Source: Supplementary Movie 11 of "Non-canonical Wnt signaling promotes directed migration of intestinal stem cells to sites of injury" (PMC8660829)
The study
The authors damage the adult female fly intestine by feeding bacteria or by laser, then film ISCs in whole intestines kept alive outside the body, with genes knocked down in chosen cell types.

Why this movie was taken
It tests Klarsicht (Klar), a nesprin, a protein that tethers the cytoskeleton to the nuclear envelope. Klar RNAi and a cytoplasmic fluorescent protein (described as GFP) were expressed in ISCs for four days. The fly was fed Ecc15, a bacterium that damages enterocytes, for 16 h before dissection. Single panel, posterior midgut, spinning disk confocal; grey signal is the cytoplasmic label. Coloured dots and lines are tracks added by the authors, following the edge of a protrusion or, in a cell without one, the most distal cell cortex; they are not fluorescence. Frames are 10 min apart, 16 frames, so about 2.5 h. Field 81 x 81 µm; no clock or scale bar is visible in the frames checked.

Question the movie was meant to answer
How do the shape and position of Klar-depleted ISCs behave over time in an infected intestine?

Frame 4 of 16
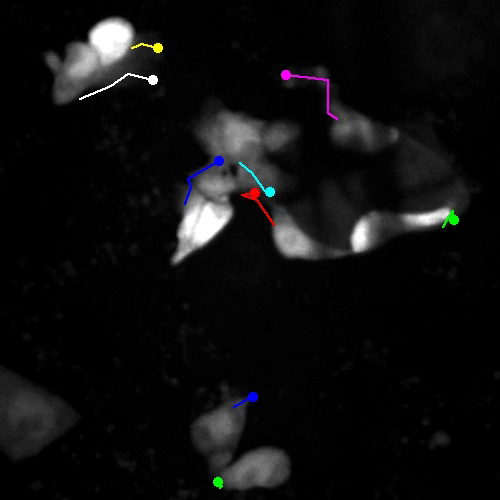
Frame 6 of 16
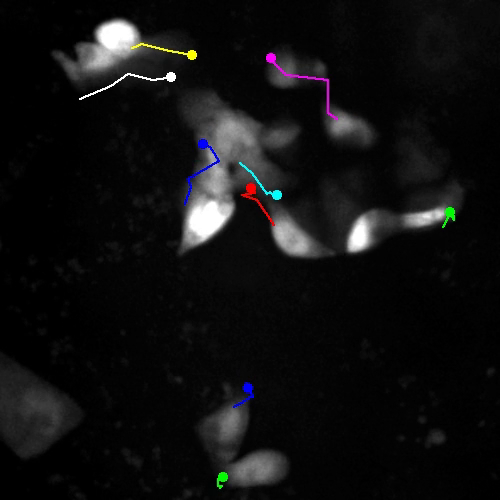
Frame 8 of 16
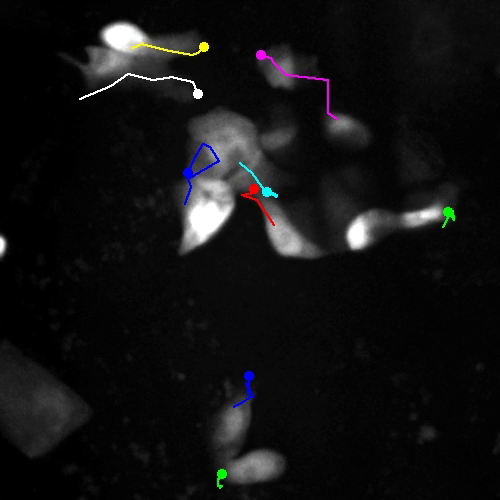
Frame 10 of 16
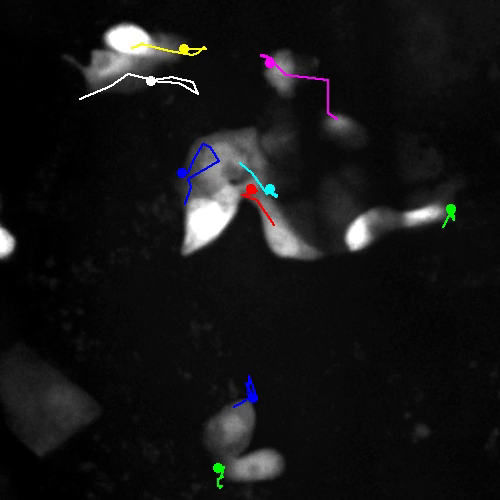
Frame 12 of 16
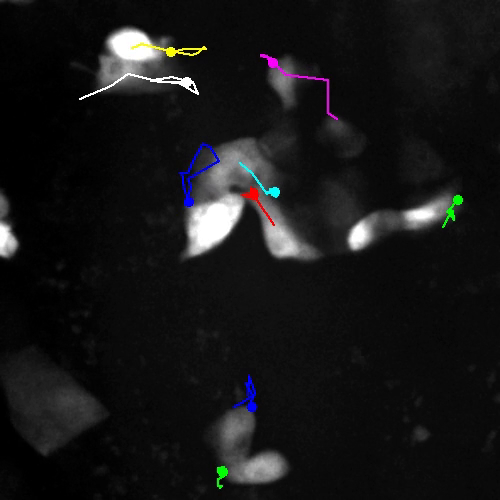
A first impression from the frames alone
A front lobe behaves like a separate body: out, nearly detached, then back by a different route. Seen: the front turns sharply, bulges into a rounded lobe (frames 5-8) whose link to the presumed rear body fades, then the lobe elongates and moves back more than 10 µm along a straighter path that points between the presumed body and the dim neighbour beside the upper cell of the central cluster. It does not retrace its outward path. Inference: either a large cytoplasmic parcel moves out and home on a thin tether, or the lobe belongs to that dim neighbour or is a separate cell. The notes assumed ownership by the rear body. If it is a separate body, it is one of the most mobile objects in the movie and would weaken the claim that bodies do not travel.

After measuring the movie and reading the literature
A stem-cell lobe seems to detach, then returns
In one of nine tracked fly gut stem cells lacking the nuclear tether Klar, a protrusion swelled to almost the size of a cell body, its visible link to the cell faded for about an hour, and it came back by a different path, but the movie cannot tell a protrusion on a hidden thread from a loose fragment or a second cell.

First, the limits. This is one event, in 1 of 9 tracked cells of one movie, and 0 of 5 other movies opened show it. No second Klar RNAi movie is listed. The tests that would decide it, a nuclear marker, a membrane marker and a z-stack, do not exist for this recording. The test I could run went against detachment: artificial tethers drawn beneath the track line, even ten grey levels bright, mostly vanish, and thin dim ones beside it are missed too.

What is seen is clear. The area above one Klar-depleted cell is empty in frames 1-2. In frame 3 a finger rises from the cell, turns sharply, and by frames 5-7 has swollen to 40-52 µm², close to the original body of 58 µm². It is continuous with the cell in frames 3-5, its weakest point 9-15 levels above a background whose noise is about 1. The link fades through frames 6-7 and is not resolved from about frame 8 to 13. The lobe then lengthens downward and returns, about 11 µm at the tip and 9 µm at the centroid, and a bridge appears on the lower side in frames 14-16. Drift is 1-2 µm.

The dim neighbour is an unlikely owner: it has no link to the lobe while the lobe forms, although the two come close late. I favour one cell with a swollen protrusion on an unseen neck, because it starts as a continuous finger, and the rear shrinks to 21 µm² while staying within 2.6 µm of its start. Against this, the visible signal is not conserved: lobe plus rear goes 144, 190, 72, 104 thousand units. Depth changes or a second cell emerging from the rear complex could do that, so a separate cell keeps about a quarter of the probability.

The source paper contains this cell. Supplementary Fig 3C outlines lobe and rear as one cell and draws their connection at the upper right at 01:00 but at the lower side later, where the 02:00 bridge is not resolved in the pixels. Supplementary Fig 4B and Fig 6 carry Klar data only as graphs. The text describes protrusion without body translocation. If the lobe were a second cell, one body here would have travelled well beyond the authors' 3 µm threshold; that is conditional and unproven.

Migrating cells that break into motile pieces are known. What remains is an ambiguous single case, useful mainly as a caution about assigning lobes to cells from a cytoplasmic label.

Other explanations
Separate cell (about 25%): FOR: lobe as large as a cell body, link not visible for about an hour, signal not conserved, rear complex has two bright parts in frames 2-5. AGAINST: begins as a thin continuous finger; authors outline one cell at 00:00; both rear parts are still present in frame 5 when the lobe already holds 69 of a maximum 105 units. Severed fragment that later touches or refuses with the parent (about 10%): FOR: no visible neck in frames 8-13, new bridge on another side. AGAINST: planted tethers under the track line or thin and dim are missed; contact is not fusion. Lobe belongs to the dim neighbour (about 3%): no link in frames 3-7, neighbour stays put; only late proximity supports it. Drift or display artefact (about 2%): drift 1-2 µm, no splice seen. Focus change probably contributes to the dimming under any of these; acquisition depth is not given in the passages read.

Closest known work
Nearest opened: PMC7265309 (passages): dendritic cells with depolymerised microtubules or lacking Lfc lose coherence and break into motile pieces. Same: a front part seeming to act independently in a complex setting. Differs: leukocytes in channels or gels, other perturbation, rupture demonstrated; no rejoining in the passages read. PMC10723291 (passages): C. elegans distal tip cell fragments when the Rac pathway is lost; a nuclear marker shows only one part is nucleated. Differs: cell, gene, and proof by markers; no return in the passages read. PMC8660829 (source, opened): shows this cell as one outlined cell. PMC12757058 and PMC12341899: abstracts only; branched migrating cells and migrating enucleated cells. Left as new: only a single undescribed case of apparent loss and return, unproven, in one Klar-depleted ISC. Searches for Klarsicht or nesprin with migration or ISCs gave no matching report.

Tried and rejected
Early ownership by the dim neighbour. Mass conservation as proof of flow: fails. Drift; phase correlation was erratic and dropped. My first claim that the lobe disconnects: withdrawn after planted tethers under the track line were missed. Automatic labelling merged objects in several frames, so hand-drawn regions were used. A whole-field component count merges neighbouring cells and was not used to count events. Nuclear position from brightness was not used, because cytoplasmic YFP is not a nuclear marker.

